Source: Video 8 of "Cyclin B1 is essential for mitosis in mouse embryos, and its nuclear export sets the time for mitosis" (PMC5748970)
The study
The authors culture and film early mouse embryos from a Cyclin B1 knockout line in a multiwell imaging chip, genotype each embryo afterwards, and inject mRNAs encoding normal or altered Cyclin B1 to study what the protein and its location in the cell do in cell division.

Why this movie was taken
It belongs to the experiments that put Cyclin B1 back into embryos lacking the gene. The embryo is Cyclin B1 −/− (label "-/-"). mRNA for wild-type mouse Cyclin B1 fused to the fluorescent protein Venus was injected into both blastomeres at the two-cell stage; filming starts later. Left: Venus fluorescence, reporting the amount and location of the injected Cyclin B1. Right: transmitted light, same embryo. There is no separate DNA or membrane marker. Spinning-disk confocal, 63× objective. The printed clock runs from 00:00 to 23:00, read as hours:minutes; most movies in the paper used 8 or 10 min intervals. No scale bar in the frames.

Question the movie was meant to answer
How does a Cyclin B1-null embryo supplied with Cyclin B1–Venus behave over time, and where is the fluorescent protein in its cells?

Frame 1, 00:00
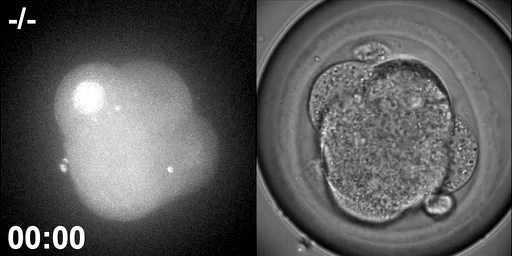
This is an early mouse embryo inside its zona pellucida, with large blastomeres overlapping in depth and smaller bodies at the margin, probably polar bodies or fragments. Only four or five cell outlines show, but a single blastomere is roughly half as wide as the whole cell mass. Equal cleavage of one egg gives about that size at eight cells, not four, so the embryo may already be past the stage where nulls stop. Cleavage divides the egg's cytoplasm without growth, and each entry into mitosis needs Cdk1 bound to a cyclin. Cyclin B1 accumulates through the cell cycle and shuttles between nucleus and cytoplasm; export normally keeps it mostly cytoplasmic until prophase, when Cdk1 activation drives it into the nucleus just before the envelope breaks down. The APC/C then marks it for destruction, allowing mitotic exit. Embryos lacking the gene are known to make their first divisions, probably on maternal Cyclin B1, then arrest in G2 around the four-cell stage. The test is whether injected Cyclin B1–Venus lets this one carry on.

The blastomeres have translated the mRNA: Venus fills their cytoplasm. In one peripheral cell, Cyclin B1–Venus is concentrated in a smooth, round, nucleus-sized compartment, well above its cytoplasmic level. That cell is probably in prophase with its envelope intact, about to enter mitosis, although one frame cannot exclude longer nuclear retention of overexpressed protein. The other cells show only diffuse signal, so they are probably at a different cell-cycle phase, or their nuclei lie outside the focal plane.

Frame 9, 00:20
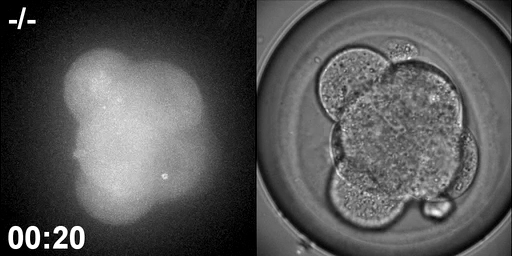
Two blastomeres have entered mitosis minutes apart, so this null embryo is doing what uninjected nulls are reported not to do after the four-cell stage. In the first cell, the nuclear Cyclin B1–Venus had already dispersed by 00:10. In a blastomere at the opposite end of the embryo, Venus showed no nuclear concentration at 00:00, filled a nucleus-sized region at 00:10 and was diffuse again by 00:20. Import followed so quickly by release fits prophase ending in nuclear envelope breakdown, and weakens the earlier alternative of long nuclear retention.

Venus persists throughout both cells, so the loss from the nucleus looks like mixing rather than APC/C-driven destruction. The first cell keeps a faint, irregular patch where its nucleus was, possibly cyclin on the forming spindle or chromosomes, which are unmarked here. Both cells now bulge more roundly from their neighbours, consistent with mitotic rounding, although the embryo also shifted. Neither has a cleavage furrow yet.

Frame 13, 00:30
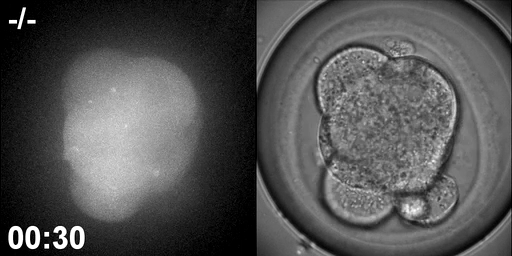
The first cell to enter mitosis no longer shows its faint central patch of Cyclin B1–Venus, and its overall signal has dropped below that of its neighbours. About 20 minutes after its nucleus dispersed, this could be the start of APC/C-driven destruction, which in other cells begins at metaphase, once the spindle checkpoint is satisfied, and lowers Cdk1 activity for anaphase. The evidence is weak, though: the embryo has rolled within its zona, carrying a small marginal body round to sit beside the refractile one, so the cell may simply lie farther from the focal plane.

The second mitotic cell, at the opposite end, keeps its diffuse Venus, as expected if it entered mitosis later and still holds its cyclin. Neither cell shows a furrow or a re-formed nucleus, so mitotic exit is not established. The first cell's shallower boundary with its neighbours probably reflects the roll too, and should not be read as compaction.

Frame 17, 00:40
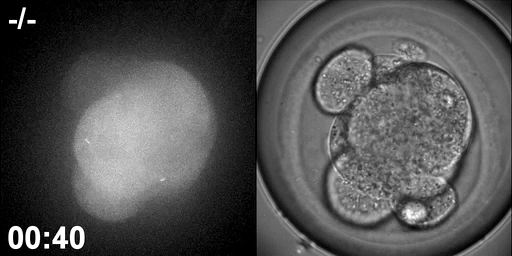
The first cell to enter mitosis has probably just completed anaphase and cytokinesis. Where its broad lobe sat at 00:30, a smaller, sharply outlined oval cell now stands apart by a deep cleft, with a second small profile next to it, under the marginal fragment. These are probably two daughters, although no furrow was caught and the embryo also shifted, so an overlapped neighbour coming into view is possible.

Cyclin B1–Venus in the oval cell has fallen close to background although its granules are in focus in transmitted light, which strengthens the case for APC/C-driven destruction over the focal-plane explanation. Loss within about 30 minutes of nuclear dispersal would release Cdk1 activity and permit mitotic exit.

The other large cells keep their Venus, so destruction appears confined to individual cells, as expected of asynchronous divisions. Two short bright Venus rods within the remaining mass might be aggregates or spindle-associated protein; their identity is unclear.

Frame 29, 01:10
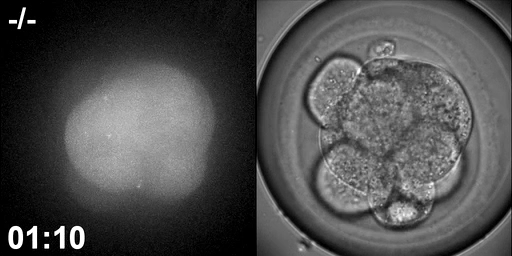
A second round of mitotic exit is probably under way at the embryo's opposite end. The rounded blastomere there, probably the second to enter mitosis, was already dimmer than the central mass at 00:40. It loses most of its remaining Cyclin B1–Venus by 01:10 while its outline persists in transmitted light. This fits APC/C-driven destruction, delayed relative to the first cell, although depth also affects the signal. A pale profile exposed beside the central cells could be its sister, but no furrow was seen.

The large central profile resolves into at least two rounded cells, with a boundary emerging around 01:00 and sharpening by 01:10. Venus stays high in both, so separation and rounding of overlapping cells is more likely than a new division, which should have consumed their cyclin.

The bright Venus rods change into a dot or small ring, then fade or move away. Such small, changing, peripheral bodies are more likely aggregates than spindles.

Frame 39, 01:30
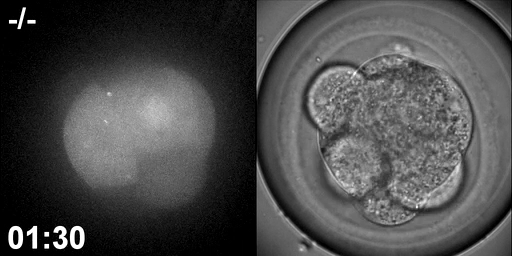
A third blastomere is probably in prophase while one of its neighbours is leaving mitosis. Between 01:20 and 01:30, Cyclin B1–Venus in one of the bright central cells, until now evenly spread, gathers into a nucleus-sized patch above the cytoplasmic level. The onset within about 10 minutes matches the import seen in the first two cells, and suggests that Cdk1–cyclin B1 activation is driving its own entry into the nucleus. The patch has soft edges, so the nucleus may lie off the focal plane or its envelope may already be breaking down.

The neighbouring rounded cell, still nearly as bright as the rest at 01:20, loses about 30% of its Venus by 01:30 and now meets the two cells it touches along sharp, straight borders. Such a cell-shaped loss beside neighbours that keep their cyclin is hard to explain by depth and fits APC/C-driven destruction in one cell. Its mitotic entry was not seen; its nucleus may have been out of focus. The embryo also rolled, changing the focus of the marginal fragment.

A Venus dot flares at 01:20 and fades by 01:30, as expected of a small aggregate drifting through focus.

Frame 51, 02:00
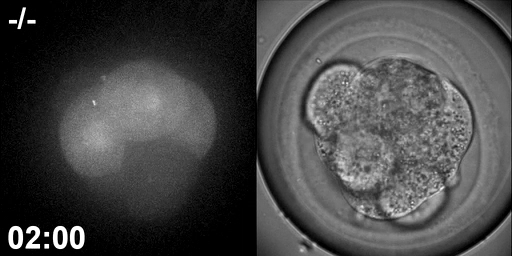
The third blastomere has entered mitosis, and a fourth is probably following, while their dim neighbour completes its mitotic exit. In the third, Cyclin B1–Venus filled a sharply bounded, round nucleus at 01:40, then spread into the cytoplasm by 01:50, leaving a small irregular patch that persists at 02:00. The soft patch at 01:30 was therefore early import, not envelope breakdown. Venus stays high in the cell, so the nuclear signal was lost mainly by mixing, before any clear destruction. The first cell left a similar residue, which makes spindle- or chromosome-bound cyclin more plausible in both, although neither structure is marked.

By 02:00, the bright neighbour, until now evenly labelled, gathers Venus into a nucleus-sized patch, as expected of early prophase.

The dim cell between them falls to about half its 01:20 level by 01:40 and then almost levels off, as expected once a cell has destroyed its cyclin. Two small lobes appear in its place in transmitted light at 01:40. They may be its daughters, although rolling could also expose them. A further bright cell flanks the third on the far side, still evenly labelled. With one cell leaving mitosis between the first pair and these later entries, the blastomeres are spread over a couple of hours, not grouped in two pairs.

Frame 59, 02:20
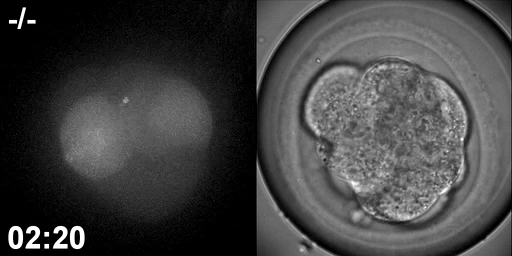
The third blastomere has probably destroyed its cyclin and gone through anaphase. By 02:10 it has lost its small central Venus patch and dimmed throughout, to about 80% of its 01:50 to 02:00 level or less, and by 02:20 to little over half while its neighbours keep theirs. Destruction of Cyclin B1–Venus, beginning about 20 minutes after nuclear dispersal and well advanced by 30, matches the first cell and suggests that the supplied cyclin can still be removed by the APC/C. New indentations appear in that part of the embryo in transmitted light, as expected if it has divided, but no furrow was followed and the embryo also shifted.

The rounded profile that still holds more Venus beside it is probably not a daughter: it is the evenly labelled cell that already flanked the third at 01:40, now set off because the third has gone dark around it.

The fourth blastomere has probably entered mitosis: its soft nuclear patch spreads by 02:10, leaving only a weak central enrichment, while the cell keeps most of its Venus and looks rounder. That fits envelope breakdown before cyclin destruction, although a sharply bounded nucleus was never seen here.

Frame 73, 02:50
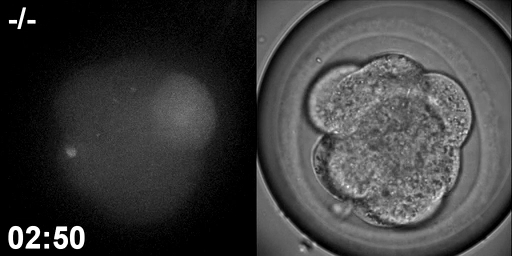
The fourth blastomere has probably destroyed its Cyclin B1–Venus and left mitosis. Its signal weakens by 02:30 and is close to that of the dim surrounding cells by 02:40, about 30 minutes after its nuclear patch dispersed, the same delay as in the first and third cells. Transmitted light then shows a deepening cleft between two lobes on that side, probably daughters, although the embryo also shifted and no furrow was followed.

The rounded cell opposite it, which kept its even Venus while the third went dark, has probably entered mitosis: Venus gathers into a strong, nucleus-sized patch at 02:30, then spreads by 02:40 while the cytoplasm stays bright, leaving a weak central enrichment at 02:50. This is the strongest nuclear enrichment since the first cells, in a cell whose cytoplasmic level is already lower than theirs was. By 02:50 it is the only bright cell left, so this round of divisions is nearly over.

A Venus dot beside the granular marginal fragment brightens as the fourth cell dims, probably an aggregate or fragment-associated protein spared from destruction.

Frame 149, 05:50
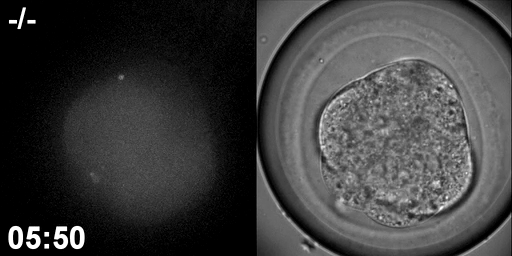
The blastomeres have left this round of mitosis and the embryo is compacting. The last cell to enter mitosis has lost its bright Cyclin B1–Venus by 03:20, at most 40 minutes after its nuclear patch dispersed, consistent with APC/C-driven destruction. A cleft now separates two lobes there, probably daughters, although no furrow was followed.

From 03:20 the deep clefts shallow, and by about 04:20 the cells have flattened into a nearly smooth mass whose boundaries are hard to trace; later change is slower. In mouse embryos, E-cadherin adhesion and cortical actomyosin tension drive compaction, which begins at the eight-cell stage. At least six cells have just destroyed their cyclin, so this embryo probably holds more than eight cells, and the flattening may be a return to adhesion after mitotic rounding: isolated eight-cell blastomeres re-flatten within 30–60 minutes of dividing (PMC5376319). Compaction can proceed without division, so the mitoses are stronger evidence of rescue.

Venus stays low and even but rises by nearly a fifth between 03:30 and 05:50, with no nuclear concentration seen. That suggests a shared interphase in which the remaining mRNA slowly rebuilds cyclin. The small persistent dots are probably aggregates.

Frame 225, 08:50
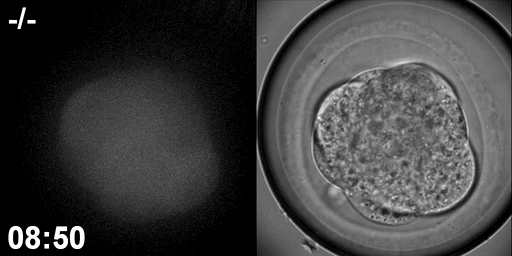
The blastomeres remain in a shared interphase and the embryo stays compacted. Cyclin B1–Venus is low and nearly even across the mass, with at most a slight rise and no nucleus-sized concentration. Brief nuclear import could be missed at this spacing, but no cell shows the lasting Venus loss that followed earlier mitoses, so another division is unlikely. About six hours after the last mitotic exit seen here, this is not necessarily an arrest: cycles at this stage usually last around 10–12 hours in mouse embryos. Cyclin is probably rebuilding slowly, because the injected mRNA is being degraded and is not replaced by transcription.

The cells still adhere broadly, but their junctions show more clearly at the margin: shallow notches deepen gradually, and by 08:50 a new one separates two rounded contours. Adhesion or cortical tension may be shifting locally, although slow rolling could also expose these boundaries. The Venus dots fade from view, consistent with aggregates dispersing or leaving focus.

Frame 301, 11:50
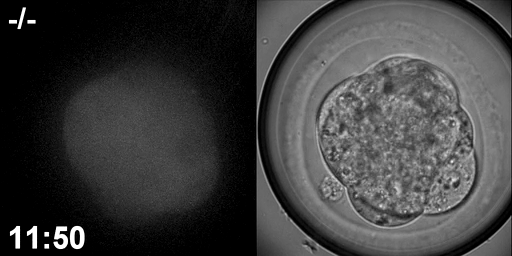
The blastomeres are still mostly in a shared interphase, but their stock of Cyclin B1–Venus has stopped growing and one cell may be entering the next mitosis. At 11:10 a faint, nucleus-sized patch appears in the middle of the mass, only a few per cent above its surroundings, and it is gone at 11:20. That brevity suits prophase import followed by envelope breakdown, but the signal is so weak that a single-frame focus change could also explain it. No other cell shows a patch.

The total signal rises until about 10:30, holds level until 11:30, then slips by about 5% by 11:50. A plateau means that synthesis from the ageing mRNA only balances turnover; the small later fall could be one cell among many destroying its cyclin, or synthesis beginning to lose. The first cells left mitosis about 11 hours ago, so they would be expected to approach their next division now.

The cells remain attached, but their outer surfaces round up and the notches between them deepen gradually, suggesting some relaxation of compaction. By 11:50 a small granular profile lies between two marginal cells. It is probably an underlying cell exposed by slow rolling, which also brings the granular marginal fragment into focus; a division is possible.

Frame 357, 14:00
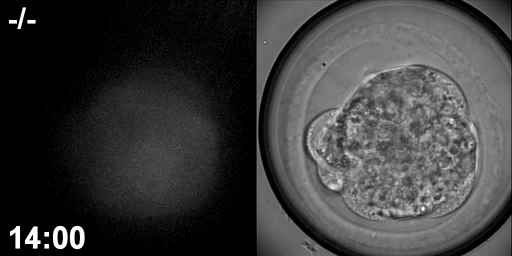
A new round of mitosis is under way, with two neighbouring blastomeres entering about 30 minutes apart. At 12:20 one inner-lying cell, evenly labelled at 12:10, gathers Cyclin B1–Venus into a soft, nucleus-sized patch that lasts until 12:40 and fades as the next begins. At 12:50 a marginal cell beside it, next to the granular fragment, shows a brighter patch, weaker at 13:00 and dispersed by 13:10 as the cell bulges behind a deeper notch. Both fit nuclear import followed by envelope breakdown, with rounding in the second.

Between 13:20 and 13:50 that side of the embryo loses most of its Venus while the opposite side keeps it, and a cell-sized dark area opens in the mass. This is probably APC/C-driven destruction in both cells, on a schedule of roughly 30–50 minutes like the earlier one. The marginal cell's broad contour gives way to a small, pale lobe set off from the mass, probably a daughter, though no furrow was caught and rolling may contribute.

Entry about 12 hours after the first pair suits a normal cycle, so even this dim stock was apparently sufficient, perhaps with help from other cyclins. The remaining cells keep weak, diffuse Venus with no clear nuclear patch, so their entry remains unresolved.

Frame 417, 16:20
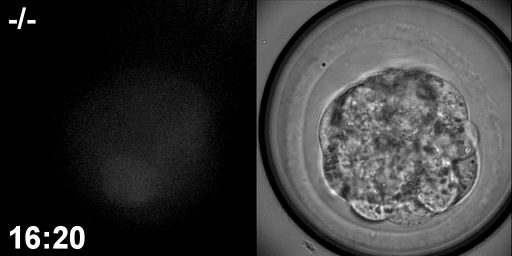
The embryo is passing through its new round of mitosis cell by cell, and most blastomeres are probably now beyond it. At 14:40 another cell, away from the first two, gathers Cyclin B1–Venus into a nucleus-sized patch about a third above its surroundings; it is weak by 14:50 and gone by about 15:20. At 15:20 a further cell, at the margin, shows a smaller enrichment that fades within about 20 minutes. Both fit prophase import followed by envelope breakdown, the second less clearly.

The total signal falls slowly until about 15:00, then by more than a third over the next hour, and by 16:20 one cell-sized region stands out near the small marginal lobes. A uniform loss, such as bleaching or mRNA decay, would not single out one cell. More likely its neighbours have destroyed their cyclin through APC/C while this cell has yet to enter mitosis: its outline is cell-sized and it shows no nuclear patch. A second, fainter area keeps some Venus too, and depth may contribute.

Lobes bulge from the margin from about 14:10 to 15:10, then largely flatten back, and smaller cell contours appear by 16:00. This suggests that cells round up, divide and re-adhere, restoring compaction, although rolling also exposes lobes and no furrow was followed.

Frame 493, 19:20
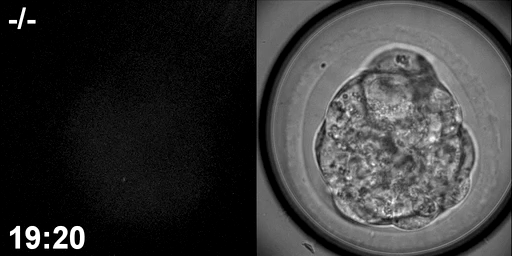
The last two blastomeres still rich in Cyclin B1–Venus go through mitosis, leaving the embryo nearly empty of the supplied protein. By 16:50 each begins to concentrate Venus in a nucleus-sized patch. In the dimmer cell the patch disperses by 17:30 as the whole cell fades into the background; a rounded cell stands next to it in transmitted light, and a lateral lobe appears there by 18:20, so rounding and division are probable. In the brighter cell the patch is most compact at 17:00–17:10 and has spread into a round, cell-sized disc by 17:30. That disc keeps most of its signal until 17:50 and drops almost to the surrounding level by 18:00. Dispersal first, then loss within about 30 minutes, repeats the schedule of the first round and fits envelope breakdown followed by APC/C-driven destruction, although no furrow was followed. With the mRNA probably almost spent, little new Venus replaces it; the remaining dot is probably an aggregate.

Meanwhile another marginal cell bulges out from 16:50, stands off as a round lobe until about 18:40, then spreads back onto the mass. It shows no distinct Venus cycle. From about 19:00 a small, smooth-walled pale compartment opens beneath it and widens by 19:20, probably the first fluid collecting between cells.

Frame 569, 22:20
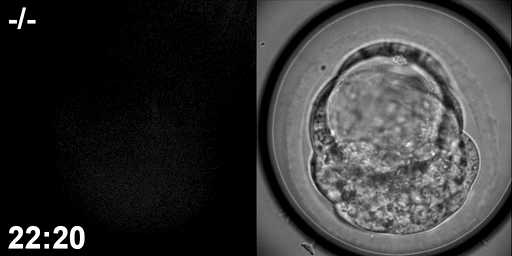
The embryo is cavitating: fluid is collecting into a blastocoel, so this Cyclin B1-null embryo, supplied with cyclin, has probably reached the early blastocyst stage. The smooth-walled compartment beneath the marginal lobe about doubles in width between 19:20 and 20:50, stretching the overlying cell into a thin shell and leaving the granular cells crowded at the opposite pole. This resembles trophectoderm around a cavity with the future inner cell mass to one side, although no lineage marker is present. In mouse embryos, Na⁺/K⁺-ATPase in the outer cells builds the ionic gradient that draws water in (PMC3162003), and tight junctions retain it. A swelling vacuole inside one cell is less likely, given the size.

Expansion is not steady. It slows after 21:00, and between 21:30 and 21:40 the cavity narrows by about a tenth while the embryo's outer wall draws in and the shell thickens. It regains its width by about 22:10 and is wider still by 22:20. Such a partial collapse and refilling suggests a brief leak between outer cells, or their contraction, followed by resealing and continued pumping; the frames do not separate these.

Faint Venus persists mainly over the cellular pole, with no nuclear import. Cavitation can run without division, so it supports continued development more than further cycling.

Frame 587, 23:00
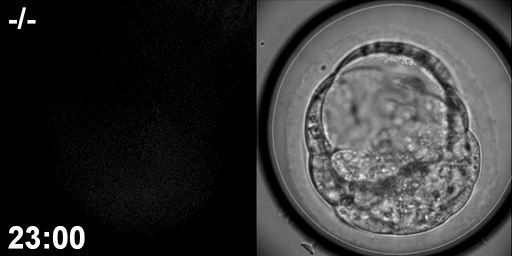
The blastocoel is still expanding, so the outer cells are probably still pumping ions inward and their junctions are holding the fluid. The cavity widens sideways between 22:20 and 23:00, its lateral wall moves outward, and the notch between the shell and the neighbouring lateral lobe shallows, as expected if fluid pressure is stretching the outer cells. The embryo still lies well clear of its zona, which fits an early blastocyst.

At the cavity floor, a granular cell gains a sharp, rounded border from 22:40 onward. Fluid may be working in between it and its neighbours, leaving it facing the lumen as a possible inner-cell-mass cell, although a small roll or focus shift could also expose it. I see no rounding or cleft to suggest division.

Cyclin B1–Venus is barely above background over the cellular pole, with no nuclear import. The supplied cyclin therefore supported mitoses earlier, but this embryo is now cavitating with little of it detectable; whether its cells can divide again is unresolved.

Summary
Cdk1 bound to cyclin B1 drives mitotic entry, and APC/C-driven cyclin destruction permits exit. This null embryo, supplied with Cyclin B1–Venus, ran that cycle cell by cell. From 00:00 to 02:30, five blastomeres in turn concentrated Venus in a nucleus-sized region, then released it into the cytoplasm within about 10–20 minutes, fitting prophase import and envelope breakdown; a sixth lost its Venus at 01:20–01:40 without its entry being seen. Most lost their Venus roughly 30–40 minutes after release, and separate lobes appeared, probably daughters. Six mitoses, and cells about half as wide as the embryo, suggest that filming began near the eight-cell stage. By 04:20 the embryo had compacted and entered a long interphase in which Venus rose by about a third, then levelled off. A dimmer second round, possibly starting at 11:10 and clear from 12:20, continued cell by cell until the last bright cell went dark at 18:00. The supplied protein then became almost undetectable, probably because destruction outpaced synthesis from decaying mRNA. A fluid-filled cavity, visible by 19:20, swelled through 23:00 apart from a brief partial collapse at 21:40, stretching outer cells into a shell and leaving granular cells at one pole: probably an early blastocyst.

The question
The movie answers this partly. Localisation is clearest: Venus is diffuse in most interphase cells, nuclear shortly before mitosis (00:00, 00:10, 01:40, 02:30; more faintly 12:50, 14:40, 17:00), diffuse again while still abundant, then lost from individual cells (00:40, 01:30–01:40, 02:10–02:40, 18:00). Behaviour is reasonably clear: two rounds of mitotic entry, compaction (04:20) and cavitation (19:20–23:00), beyond the reported null arrest. Rescue is inferred: this movie has no uninjected null, although one in a companion movie goes from two nuclei to four and still shows four interphase nuclei nine hours later. One embryo cannot measure the frequency of rescue. No furrow was followed, cells overlap in depth, and without DNA or membrane markers neither chromosome segregation nor cell number is established.

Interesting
1. Cells at 12:20–17:00 probably entered mitosis with much less Cyclin B1–Venus than in the first round, about a third of the level or lower. The requirement may be low, smaller cells may need less, or another cyclin may help. The dimming is clear; the cause is a guess. Titrate the mRNA, correct for depth and bleaching, and deplete cyclin B2 or A2.

2. Mitotic entries spread out: those seen in the first round span about 2.5 hours (00:00–02:30), and those clear in the second span over 4.5 hours (12:20–17:00). Cycle lengths may drift apart, or cells with less cyclin may take longer to reach threshold. Low confidence, as lineage is unknown and some entries were missed. Track lineages with a membrane and histone marker, and relate Venus level to entry time.

3. After nuclear dispersal, the first and third cells kept a small irregular Venus patch, which disappeared before or as the cell dimmed (00:20–00:30, 02:00–02:10). Cyclin may bind the spindle or chromosomes. Moderate confidence in the patch, low in its identity. Co-image tubulin and DNA at one-minute intervals, with Venus alone as control.

